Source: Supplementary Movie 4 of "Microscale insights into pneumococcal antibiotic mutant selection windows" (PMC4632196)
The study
The authors expose the antibiotic-susceptible bacterium Streptococcus pneumoniae to a range of antibiotics and follow the response in bulk cultures and in single cells under the microscope.

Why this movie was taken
It is the single-cell counterpart of liquid-culture tests with a concentration series of ampicillin, a β-lactam that inhibits the transpeptidases (PBPs) of cell wall synthesis. Strain D-PEP22 (a D39 derivative; its luciferase reporter is not imaged here) was spotted on a 10% polyacrylamide slide made with growth medium and soaked in the drug, at 37 °C. Phase contrast only, no fluorescent marker. Four labelled panels: no antibiotic (Control, top left), ampicillin 0.01 µg/ml (top right), 0.015 µg/ml (bottom left) and 0.022 µg/ml (bottom right). One image every 10 min for 20 h; the printed clock (hours:minutes) runs from 01:00 to 21:00, counted from the start of cultivation, as the first hour was needed for the slide to stabilise. Scale bar 5 µm.

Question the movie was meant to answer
How do the growth, shape, size and fate of individual cells and their progeny compare over time between the ampicillin concentrations and the untreated control?

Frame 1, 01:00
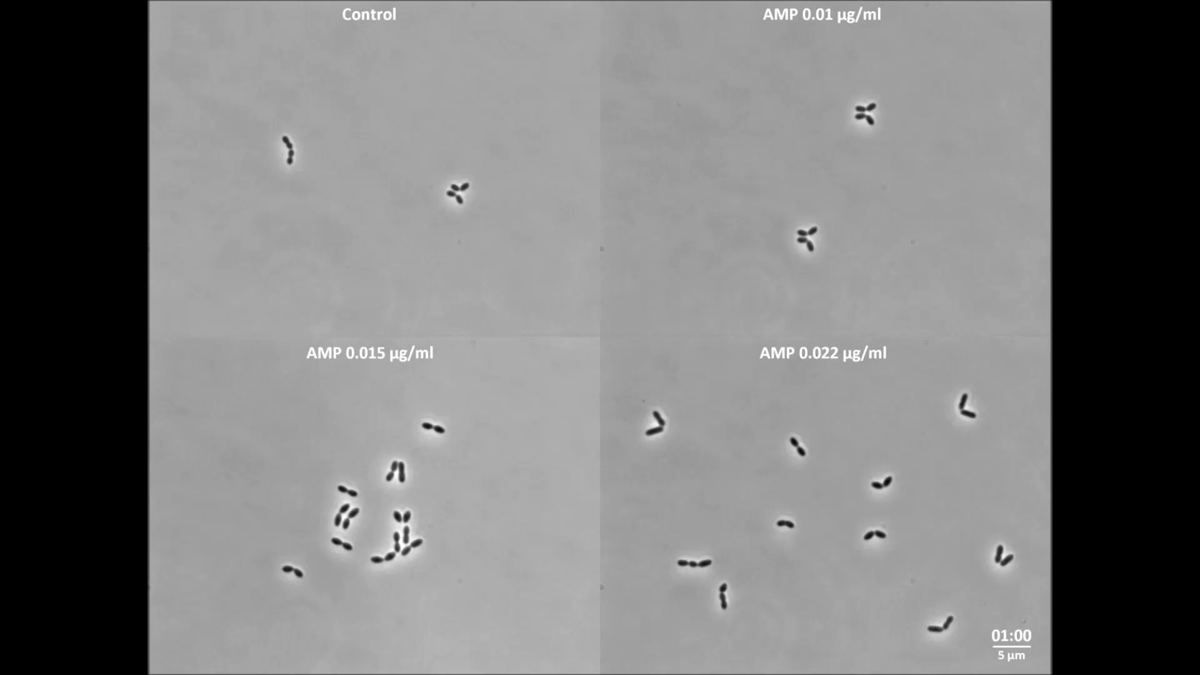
The pneumococci on each slide are ovococci, slightly elongated cells that divide across their long axis and often stay joined as pairs or short chains. In this species, new peptidoglycan is known to be inserted at midcell by two cooperating machineries: a septal one centred on PBP2x, which builds the cross-wall, and a peripheral one centred on PBP2b, which lengthens the cell. Ampicillin acylates the transpeptidase sites of PBPs, so partial inhibition could unbalance elongation and division, while stronger inhibition can lead to lysis, helped by the autolysin LytA. The series asks where growth gives way to deformation and death.

After the first hour, cells at every dose are still intact: all are uniformly phase-dark, meaning dense cytoplasm is retained, and I see no ghosts. The control holds one four-lobed chain and one cluster of four, and 0.01 µg/ml two similar clusters, probably each from one founding pair or chain. Constrictions show that cells are in the division cycle. At 0.022 µg/ml most are pairs, and several cells look longer and more rod-like than control cells. That may be an early division delay, but cell-cycle stage could also explain it. Founder numbers differ between panels, so lineages, not total cover, should be compared.

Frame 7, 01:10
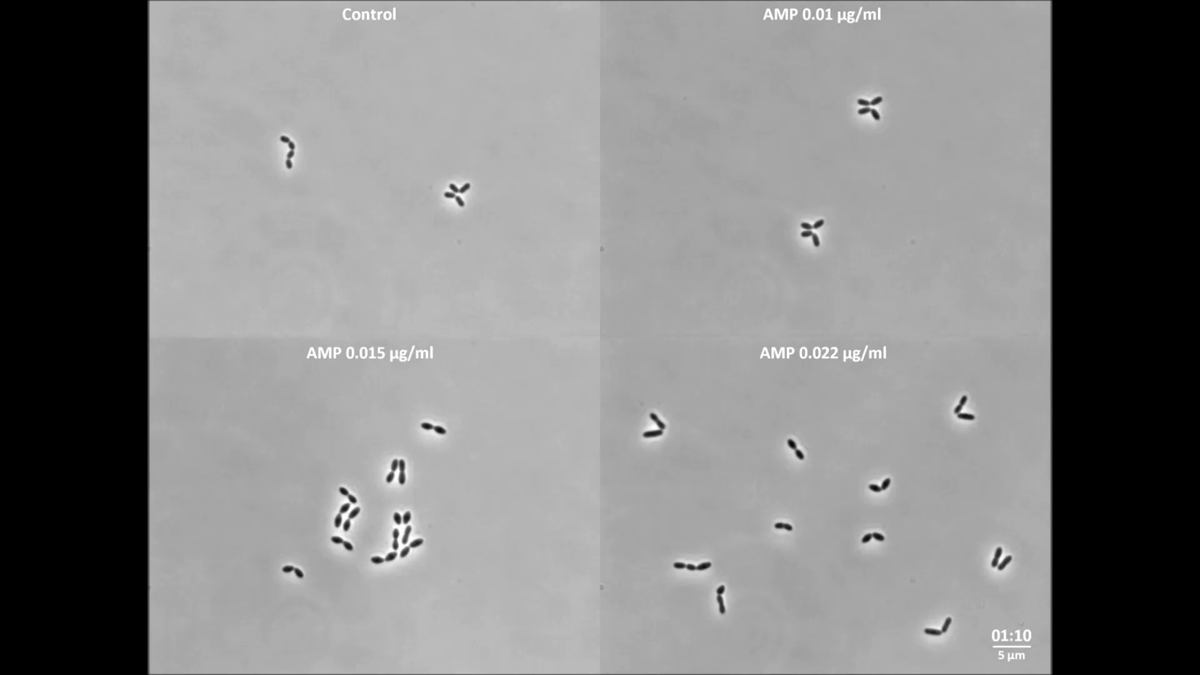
The untreated pneumococci keep growing and are completing division. The control chain has lengthened, its constrictions have deepened, and its four lobes now bend against one another like hinged links. Septal synthesis has probably nearly closed the cross-walls, while the daughters stay joined at narrow poles. This fits the earlier reading of the chain as cells in mid-cycle. In the neighbouring cluster of four, each cell is slightly longer, as expected from peripheral wall insertion at midcell.

Ampicillin has not visibly stopped growth at any dose. Cells at 0.01 µg/ml lengthen much like the control, and small gains are visible in some cells at 0.015 and 0.022 µg/ml. At the highest dose, one short curved cell now shows a clearer waist, so constriction can still proceed there. No cell has swollen, lost its phase-dark contents or lysed. Enough PBP activity probably remains for wall synthesis, but ten minutes is too short to compare growth rates or settle whether the rod-like cells are delayed in division.

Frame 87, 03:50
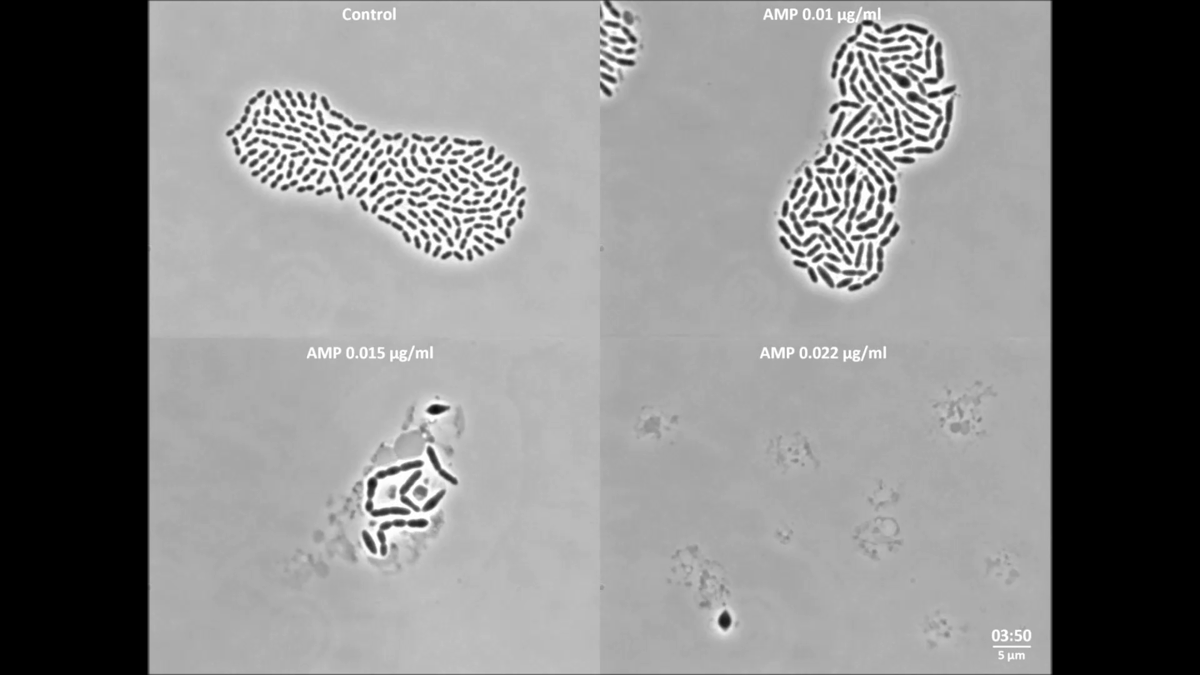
Ampicillin now separates the doses into growth, partial survival and near-total lysis. Untreated pneumococci multiplied from eight to roughly 250 short ovococci (median about 1.2 µm), doubling about every 35 minutes, and their two single-layer microcolonies merged. At 0.01 µg/ml, cell area grew as fast, about 26-fold, but went into fewer, longer cells (about 190, median 1.65 µm), with some swollen and a little debris. Elongation thus outpaces septation.

At 0.015 and 0.022 µg/ml, many cells bulged at midcell into lemon shapes by 01:40. Lysis began by 01:30 at 0.022 and by 01:40 at 0.015, leaving pale remnants; the first cell lost was still a straight rod, so bulging is not a required step. PBP2x depletion is known to give lemon-shaped cells (PMC3983041), so septal closure probably failed while wall insertion continued; LytA may finish the lysis. At 0.022, one swollen cell remains; a small pair that barely grew lysed after 03:00, so its slow growth only delayed death. My earlier inference of sufficient PBP activity at this dose did not hold.

At 0.015, survivors still lengthen as chains amid the debris, perhaps because cells differ in tolerance or dead-cell PBPs bind drug locally.

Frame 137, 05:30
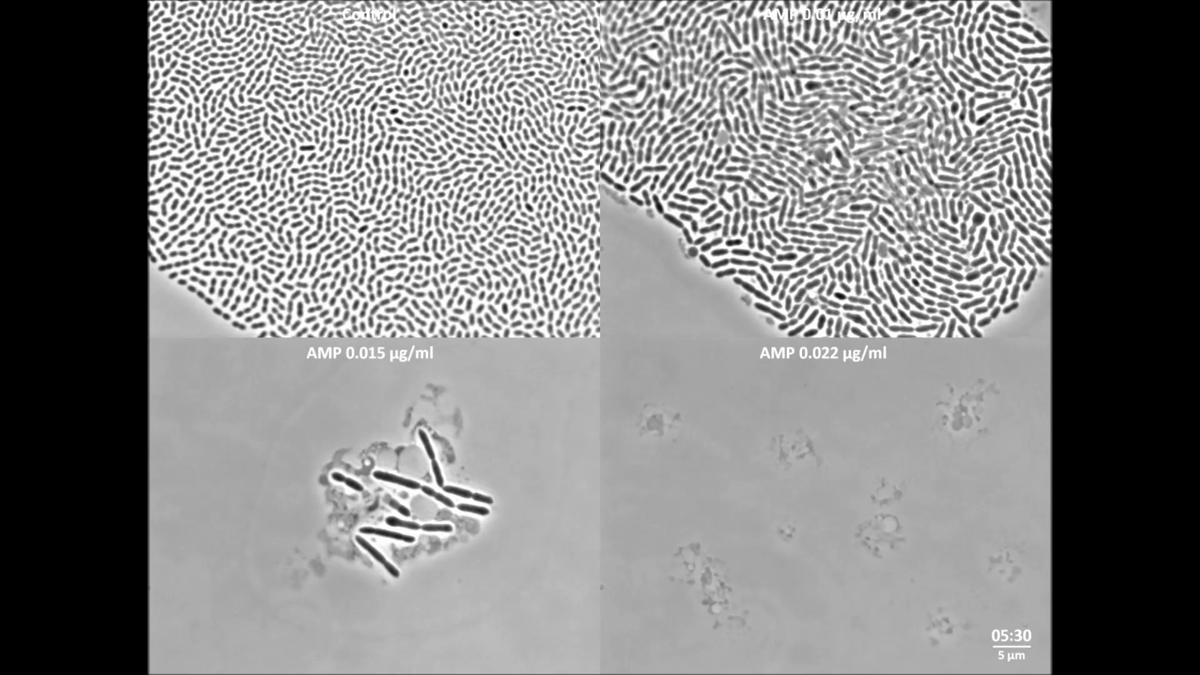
Ampicillin has finished killing at 0.022 µg/ml, but at 0.015 a few pneumococci persist by growing into rods. At the highest dose the last swollen cell lysed by 04:00, and only unchanged remnants follow, with no regrowth.

At 0.015, the lemon-shaped cell and several of the ring of survivors lysed by about 04:20, one bulging sideways first. The others kept elongating at nearly constant width, some reaching several times control length, and still placed occasional constrictions. Peripheral synthesis therefore probably stays active while septation is slow but not abolished. Continued losses offset this growth, so survival looks precarious rather than a stable tolerance.

At 0.01, the long-celled colonies expanded and merged, so proliferation outweighs scattered death. By 05:30, cells in the crowded centre have paled, either from lysis or from being pushed out of focus as layers stack. The untreated short ovococci have filled most of the field, partly by meeting a neighbouring colony, so cover now overstates their division rate.

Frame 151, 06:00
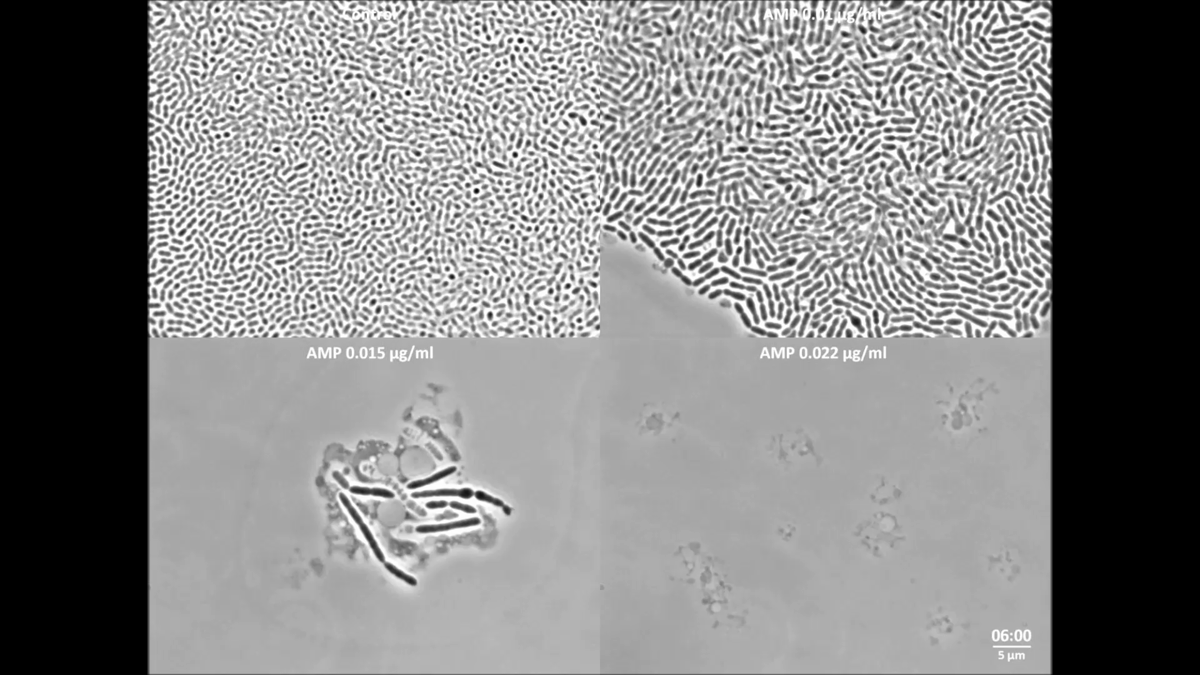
At 0.015 µg/ml, ampicillin keeps killing rods that are still elongating. Two lysed by 05:40. By 06:00 the long central rod, the upper partner of the bent pair and a rod with a ballooned pole had also collapsed into pale ghosts, while linked partners of the latter two stayed phase-dark. Shared ancestry and surroundings therefore do not ensure survival; local wall failure, probably where synthesis and LytA-type hydrolysis fall out of balance, may decide each cell's fate. Some ghosts are banded, perhaps marking incomplete cross-walls or fragmented cytoplasm. A survivor now bulges beside a constriction, so division sites look vulnerable.

Untreated pneumococci fill the field, and many now appear as dark dots. Crowding is probably tipping cells upright into a second layer, so their apparent shortening need not be a true size change. At 0.01 µg/ml the colony still advances, and much of the pale centre is phase-dark again, favouring stacking over mass lysis. At 0.022 µg/ml nothing regrows.

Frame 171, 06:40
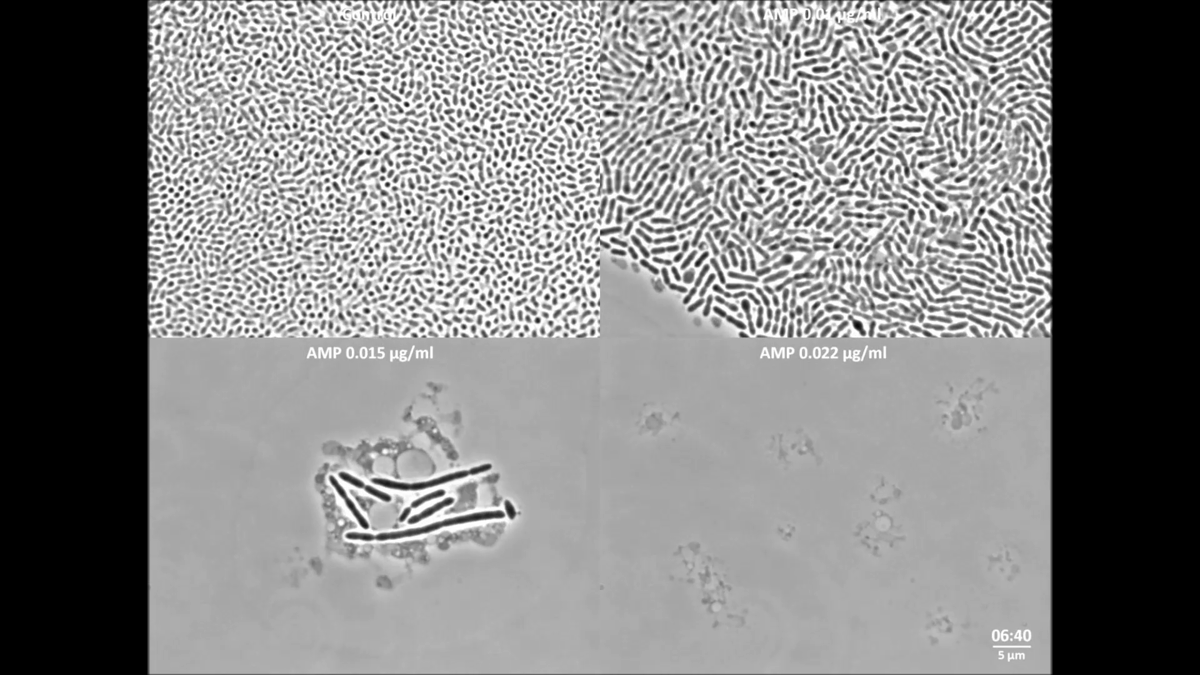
At 0.015 µg/ml, ampicillin kills by abrupt lysis without visibly slowing the wall growth of survivors. Two rods grew about 2.4-fold in 40 minutes, close to the control's earlier doubling time, and now reach roughly 16 and 21 µm with mostly shallow constrictions. Biomass and peripheral wall synthesis therefore seem near normal, while septation lags.

Their neighbours died one after another. The distal rod of the long chain lysed by 06:10, and half of the remaining rod became a banded ghost by 06:20, leaving its linked partner intact. The bulged cell lysed by 06:30 into a pale, rounded body that had collapsed by 06:40, so the bulge beside its constriction did precede rupture.

At 0.01 µg/ml, the front has nearly stalled. A few pale ghosts line the colony margin and appear among dark cells inside, but they are too few to account for this alone. The packed control is also settling at this time, so nutrient exhaustion, acidification or crowding probably slows growth in both. Nothing regrows at 0.022 µg/ml.

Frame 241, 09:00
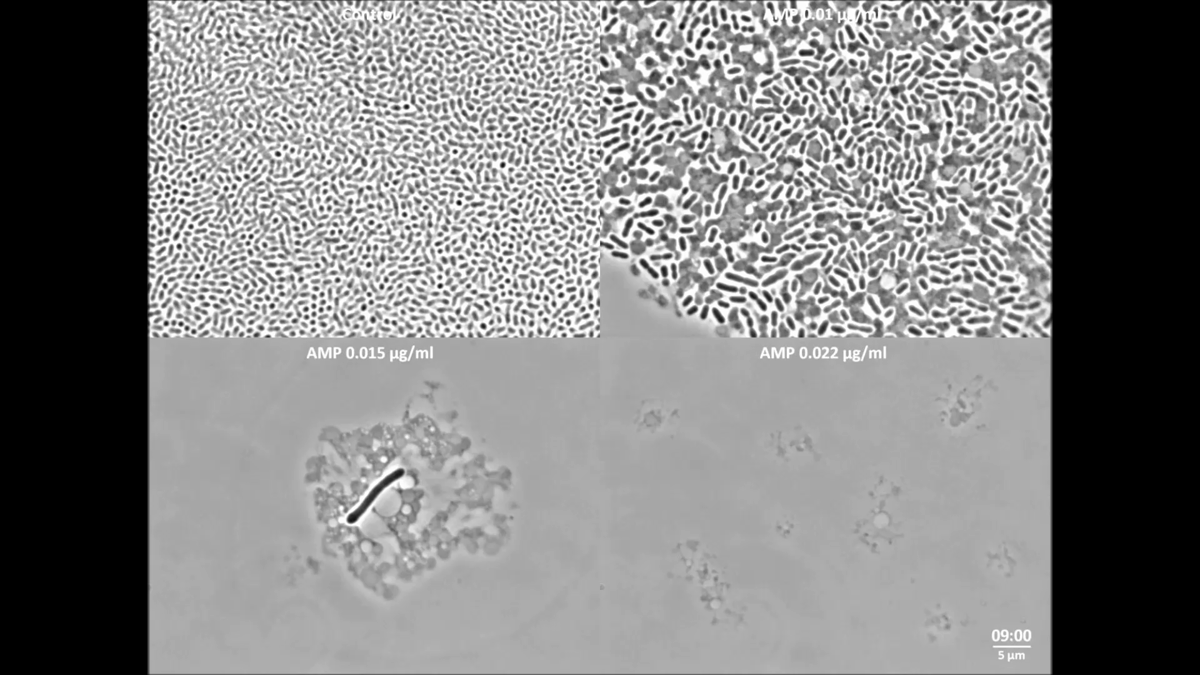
Ampicillin has nearly extinguished the survivors at 0.015 µg/ml, and death now visibly outweighs expansion at 0.01. At 0.015, the two longest chains had largely collapsed by 07:00, but short end segments outlived their neighbours by 10 minutes or more, so some cross-walls had closed. The remaining pneumococci kept lengthening right up to their lysis, one segment after another, leaving one curved rod that is still growing and has reached about 9-10 µm among ghosts. Wall synthesis therefore persisted, but division did not supply survivors fast enough to replace the dead.

At 0.01, the front stopped by about 07:10, and lysis accelerated after about 07:40: ghosts spread through the colony interior. The remaining phase-dark cells look shorter and more separated than at 06:40. Septation may be catching up as crowding or nutrient limitation slows elongation, lysis of linked partners may leave single cells behind, or longer cells may be dying preferentially. LytA-driven autolysis, known in dense pneumococcal cultures, could add to drug-induced wall damage. The packed control shows no comparable lysis, so crowding alone does not explain the timing. Nothing regrows at 0.022.

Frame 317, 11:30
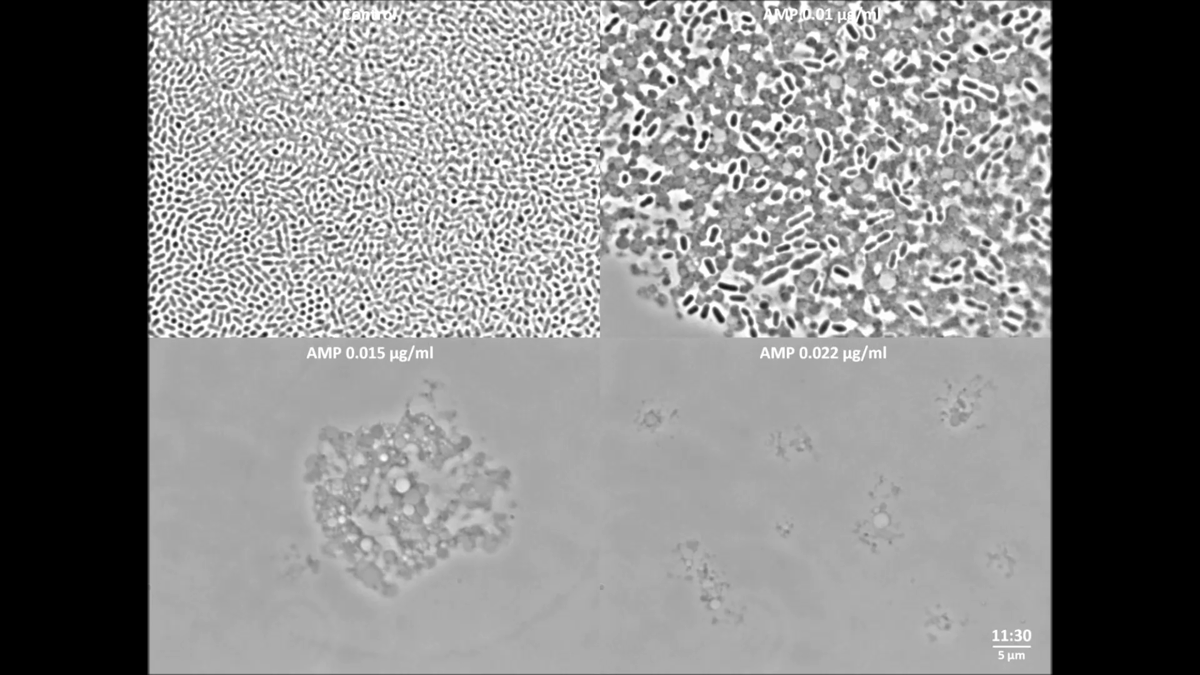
Ampicillin has now eliminated every visible pneumococcus at 0.015 µg/ml: the last curved rod was a banded ghost by 09:10. The large, pale rounded body beside it, released by an earlier lysis, vanished between 09:20 and 09:30, probably by rupturing. No dark cell reappears, so survival there was only delayed death.

At 0.01 µg/ml, cells die one by one throughout the colony, and by 11:30 rounded grey ghosts outnumber scattered phase-dark survivors, which occupy less than half the area they did at 09:00. Those survivors hardly lengthen or move, the front stays put, and gaps are not refilled, so death now proceeds with almost no replacement. This differs from the earlier lysis of fast-elongating rods. LytA-type autolysis of walls already weakened by the drug, as growth stops, is a plausible cause, but this movie cannot test it. Several long rods and linked cells persist near the margin, which weakens my suggestion that longer cells die preferentially.

The untreated lawn stays densely packed without comparable ghosts, so stopping growth alone does not trigger this lysis. Nothing regrows at 0.022 µg/ml.

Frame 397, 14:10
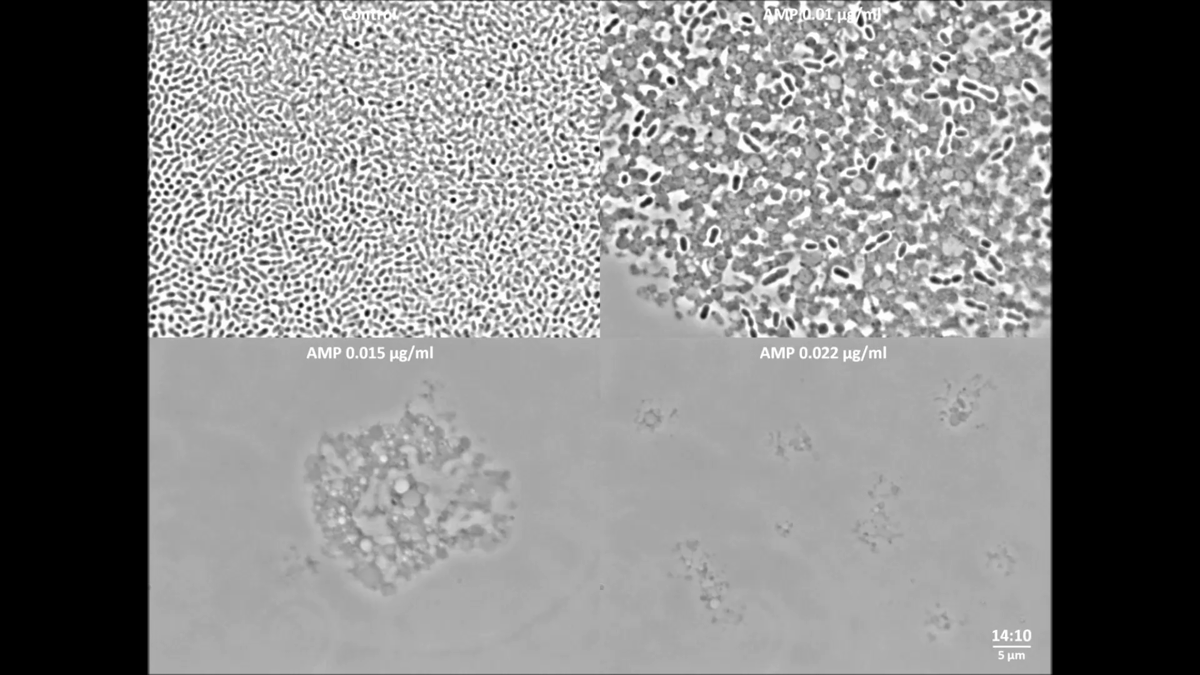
At 0.01 µg/ml, the remaining pneumococci keep lysing one at a time, leaving perhaps half as many phase-dark cells as at 11:30, now isolated among grey ghosts. The losses are gradual and scattered through both the interior and the margin. Survivors hold their position and length, and no daughters fill the gaps, so growth has probably stopped in most of them. Long and short cells both die and both persist, so length alone still does not predict fate. Each cell may cross its own lysis threshold as LytA-type hydrolases act on drug-weakened wall, though starvation could contribute. Persistence here may mean dormancy or delayed death; phase contrast cannot show viability.

The untreated lawn only rearranges locally, as some upright cells tilt, and it shows no comparable ghosts. It has therefore not yet entered mass autolysis.

At 0.015 and 0.022 µg/ml, only remnants change: a rounded vesicle at the highest dose vanishes between 12:20 and 12:50, probably by rupturing, and nothing regrows.

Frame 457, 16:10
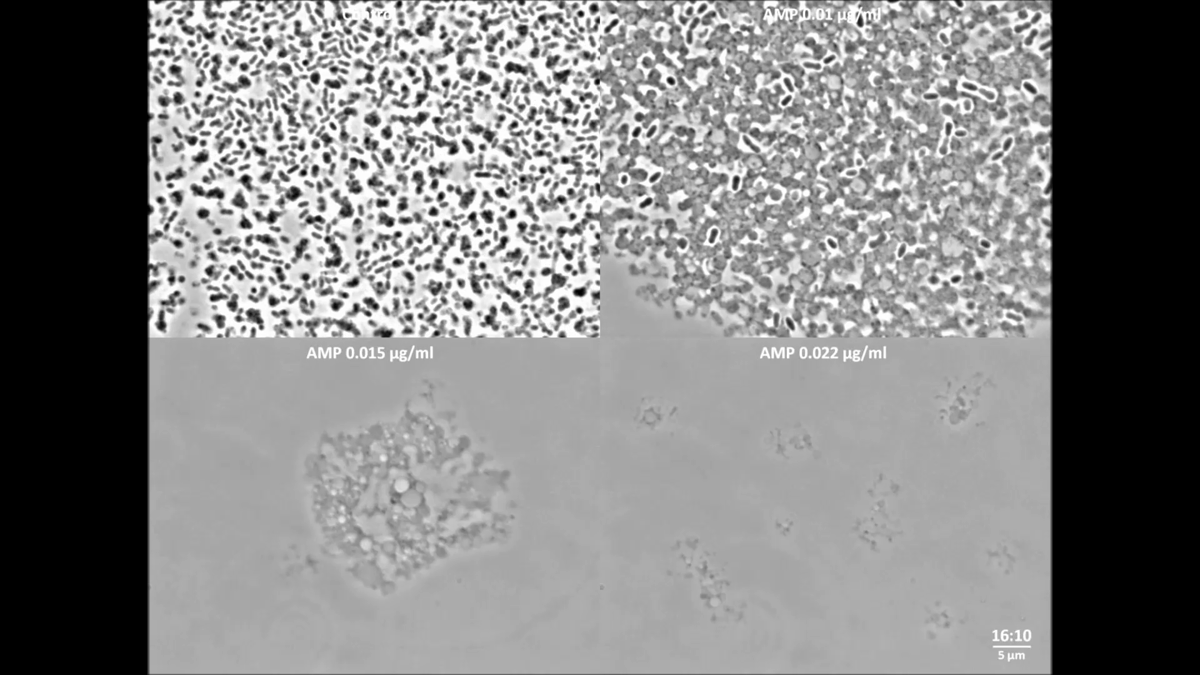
The untreated lawn is now losing its even packing, roughly eight hours after it filled the field. The first small gaps open along one edge by 14:30, more appear by 15:10, and by 16:10 the loosening has spread across the field, leaving separated cells and dark, lumpy clumps. Neighbouring cells draw together into these clumps, which are darker than the single layer was, while the total phase-dark cover stays about constant. That fits cells gathering and stacking better than mass lysis, and the gaps are mostly smooth and lack the grey ghosts seen with ampicillin. LytA-driven autolysis, known in stationary pneumococci (PMC6456293), could still remove some cells and release DNA that glues the others together; overlap in the clumps prevents a reliable count of losses.

At 0.01 µg/ml, scattered phase-dark pneumococci continue to become ghosts, including several near the colony margin, leaving perhaps half to two-thirds of those at 14:10. Survivors, including a linked pair deep in the colony, hold their place and length, so death still proceeds without replacement. The two higher doses show only static remnants and no regrowth.

